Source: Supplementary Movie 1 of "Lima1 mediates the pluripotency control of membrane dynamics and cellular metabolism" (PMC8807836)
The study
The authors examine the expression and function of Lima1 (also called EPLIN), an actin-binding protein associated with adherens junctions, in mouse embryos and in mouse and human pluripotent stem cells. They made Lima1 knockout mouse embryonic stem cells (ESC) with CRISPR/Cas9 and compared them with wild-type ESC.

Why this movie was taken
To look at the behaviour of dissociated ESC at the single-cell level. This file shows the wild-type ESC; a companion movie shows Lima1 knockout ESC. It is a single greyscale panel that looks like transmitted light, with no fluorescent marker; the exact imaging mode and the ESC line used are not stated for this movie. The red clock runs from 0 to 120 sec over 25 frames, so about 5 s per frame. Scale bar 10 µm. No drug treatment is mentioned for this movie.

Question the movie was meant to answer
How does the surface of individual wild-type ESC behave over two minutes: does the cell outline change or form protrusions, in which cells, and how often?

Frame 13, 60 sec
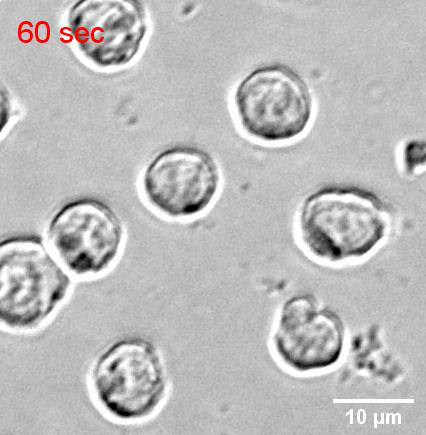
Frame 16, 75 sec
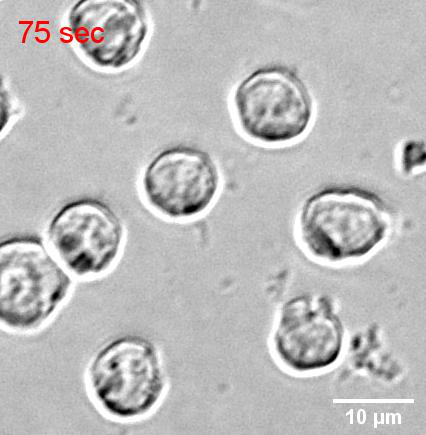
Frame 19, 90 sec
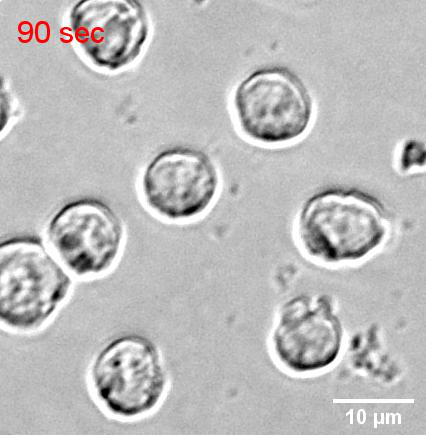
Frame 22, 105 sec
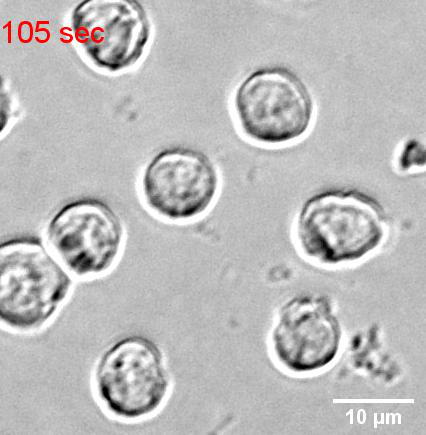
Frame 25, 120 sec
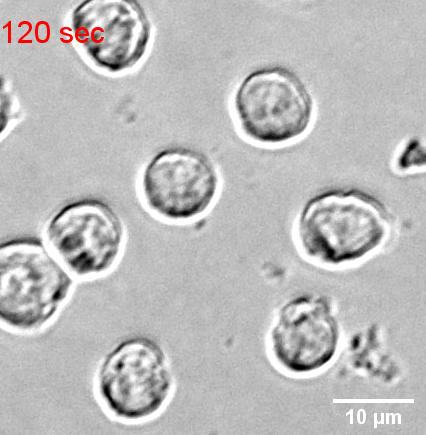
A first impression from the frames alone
Notch closure may trap medium rather than fill with cytoplasm. Seen: the notch is open at 95 s, indistinct at 100 s, and bridged by a dark edge at 105 s. A bright band then remains where the notch had been, above a dark arc, and persists to 120 s; the projections rise little. Inference: besides a new bleb in the notch, the two projections may have met and enclosed extracellular fluid, like a macropinocytic cup. The bright band at the position of the former gap and the dark arc near its floor suit that reading. Tilt or overlap is also possible.

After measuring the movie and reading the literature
Notch in blebbing stem cell probably refills
In one wild-type mouse stem cell, the gap between two surface bulges closes within about 10 seconds; the bright patch seen afterwards lies mostly outside the old gap and keeps enlarging, which suits a new or re-inflated bulge better than swallowed fluid, although the contents were never labelled.

What fills the closed notch cannot be told from this movie: there is no fluid dye, no membrane or cytoplasmic marker and no depth. Everything below concerns one event in one cell.

The cell begins with a smaller left lobe and a large right dome. A knob appears at 65-70 s, leaving a bright notch between it and the lobe. The reader proposed that the notch was then roofed over and trapped medium.

The closure is real. Between 95 and 105 s the notch changes by 13 and then 23 grey levels per frame, while the cell's lower half and two other cells stay within 4.5-8. Focus, drift or splicing cannot explain that.

The details supporting trapping hold only in part. The bright band is not simply the old gap: the notch dims at 100 s, and the band then appears 0.9 µm lower and to the left, reaching 1.3 µm by 120 s. Only 7-29% of its pixels were notch pixels. Against my reading, the band does share the notch's columns at a lower level, and allowing a 2 px shift brings the overlap close to the weakest control. The dark roof starts along the lobe's own crest, with a pale break beside the knob. It then advances toward the knob, so the break narrows. The dark arc was present as a line before closure.

After closure the band enlarges from 91 to 123 px at half maximum and the roof-to-floor distance grows by 0.26 µm. An expanding bulge would do this; a sealed pocket would not be expected to. The pace matches blebs on dissociated human ESC, about 8 s. I had also taken the bright stripe under a dark edge as a general mark of convex cell borders. A wider check found it strong in only two of six cells, so that argument is weak.

I favour a new bleb or re-inflated lobe shoulder (about 0.62). A lobe rolling across the notch comes next (0.20), because the crest hardly rises. Trapped fluid remains possible (0.12).

The paper reports and counts rare blebs in wild-type ESC; I found nothing there on notch closure or fluid uptake. Two knockout cells examined by eye showed no recognisable sealed pocket. Fluid uptake by colliding ruffles and with blebs is already published in other cell types. What is left is a local detail of ordinary blebbing.

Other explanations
1. Lobe rolling or tilting across the notch: about 0.20. For: crest height nearly constant, pre-existing dark base line moves left and down. Against: rest of the cell does not change, knob stays in place; change takes two frames.
2. Medium enclosed between lobe and knob: about 0.12. For: a roof over a pocket could give dark-bright-dark; the band shares the notch's columns; the gap beside the knob narrows. Against: little pixel overlap, dim intermediate frame, enlargement after closure, break still pale at 120 s. None of these is decisive.
3. Focus, drift or compression artefact: about 0.02. Against: control regions flat.
4. Other, e.g. a vacuole or organelle entering the plane: about 0.04.

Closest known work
Nearest: PMC6414319 (passages opened), dynamic blebs in dissociated human ESC, about 8 s to form. Same: fast blebs on single pluripotent cells. Differs: human cells; no notch closure in the passages read. What is left as new: only the local detail that a bulge fills a notch between two others, seen once.
PMC8355319 (passages opened): macropinosomes from collisions of adjacent PI3K-rich ruffles in macrophages. Same: geometry proposed by the reader. Differs: ruffles, with 3D membrane markers.
PMC3009604 (passages opened): bleb-associated macropinocytosis in virus-exposed endothelial cells, with dextran. Differs: attributed to bleb retraction.
PMC13213987 (passages opened): invaginations at the base of expanding blebs, without endocytosis; a different, membrane-labelled structure.
PMC6391022 (abstract passage only): cytoplasm flows into zebrafish germ-cell blebs without total cell volume change.
Not opened: Yanagida et al., cited in the source paper.

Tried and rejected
Focus change, drift, splice: rejected.
Notch brightness persisting in place: below both stable-structure controls without shift; with ±2 px slack only just below the weaker control at the strictest threshold.
Bright fringe as a general sign of a convex cell edge: failed as a general rule, strong in 2 of 6 cells, so I no longer lean on it.
Band growth as a threshold effect: checked with relative cut-offs; growth remains.
Permanent break between roof and knob: weakened, the break narrows.
Equivalent event in the KO movie: none recognised by eye.

